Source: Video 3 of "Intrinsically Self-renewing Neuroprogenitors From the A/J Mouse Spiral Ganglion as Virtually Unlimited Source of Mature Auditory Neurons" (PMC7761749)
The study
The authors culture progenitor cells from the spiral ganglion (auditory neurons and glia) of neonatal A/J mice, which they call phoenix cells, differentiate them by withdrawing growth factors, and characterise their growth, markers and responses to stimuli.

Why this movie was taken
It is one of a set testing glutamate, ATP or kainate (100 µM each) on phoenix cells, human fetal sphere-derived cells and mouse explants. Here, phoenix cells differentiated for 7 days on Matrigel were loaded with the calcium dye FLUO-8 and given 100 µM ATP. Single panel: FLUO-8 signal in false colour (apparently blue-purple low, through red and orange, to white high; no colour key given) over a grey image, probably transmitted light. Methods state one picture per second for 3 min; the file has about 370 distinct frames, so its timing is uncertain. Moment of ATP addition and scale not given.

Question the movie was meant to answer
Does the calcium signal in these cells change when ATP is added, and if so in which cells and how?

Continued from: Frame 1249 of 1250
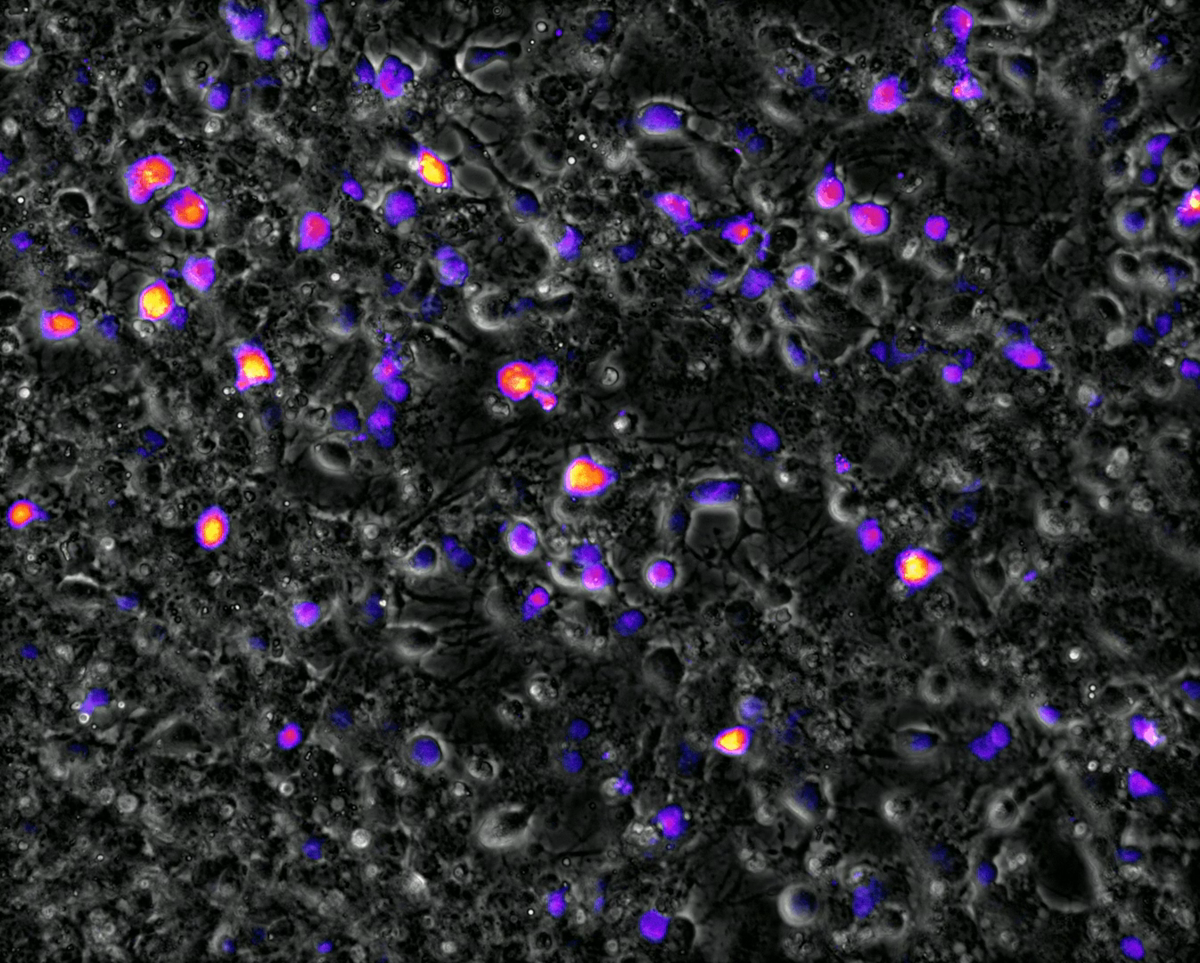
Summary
Spiral ganglion progenitors differentiated for seven days form a mixed culture that keeps resting calcium low by pumping it out or into stores. Extracellular ATP can raise it through P2X entry or P2Y-driven store release; both receptor families occur in spiral ganglion neurons (PMC12831720). Until frame 196 most cells held steady FLUO-8 signals, apart from one cell that rose and stayed high and a central group that climbed slowly. At frame 202 a disturbance, probably ATP addition, swept loose bright cells away. From frame 250 many attached cells raised calcium, more than half of all responders within the next two images and most densely on the left, with no front crossing the culture; other cells and granules dimmed at the same moment. Total signal peaked near frames 450 to 600. Late cells still joined until about frame 850, but from about frame 600 most responders fell by roughly 7 per cent per image. Two cells instead climbed slowly into the last part of the movie. The file contains only 25 real images, each held for about 50 frames, so order is reliable but rates within a hold are not.

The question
The movie answers this partly. Calcium rises in a scattered subset of attached cells after the presumed ATP addition: compare frames 1 and 196 with 301, 400 and 499. About 80 of some 130 cells and fragments that were ever clearly labelled rose. Rises are staggered and prolonged, then decline unevenly (frames 700, 949 and 1249). Many cells never become detectable. A causal link to ATP is likely but unproven, because the addition time is not marked and no vehicle control is shown. In the companion kainate movie, a refocusing disturbance that probably marks addition is followed by almost no rises, so handling alone is a less likely cause. In the glutamate movie many cells respond and stay high. The dye cannot say whether responders are neuron-like or glia-like, or separate P2X entry from P2Y-driven release. Uncertain timing prevents reliable latencies or durations.

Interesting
First, two distant cells climb slowly instead of jumping: an elongated cell beside an unlabelled neighbour, from about frame 700, and a lower-central cell, clearly from about 850. The rises are clear, their cause is not. They resemble the slow climbs seen before the disturbance, so spontaneous activity or failing calcium control is as likely as late ATP action. The first appearance of the elongated signal could also be a neighbouring cell sliding. A vehicle control, apyrase and a viability dye would help.

Second, most responders decline by a similar fraction per image. Signal in the kainate movie fades by about 3 per cent per image and the glutamate response hardly fades, so bleaching or dye loss probably explains only part of the decline; waning entry or ATP breakdown could explain the rest. The round cell beside the vertical chain falls almost completely while the lobed central cell stays high. Two round cells saturated from the start collapse after the response begins, which is better read as dye leaking from dying cells than as recovery. Calcium-free medium, ATP washout and a ratiometric dye would separate these.

Third, responders lie beside silent cells, yet touching or nearby cells respond at more similar times than chance would give. The effect is weak and short-range, so local ATP release, gap junctions or shared mixing could all produce it. Gap-junction blockers and apyrase would test spread, an ionophore at the end would check loading, and staining the same cells for neuronal, glial and P2 receptor markers would test identity.

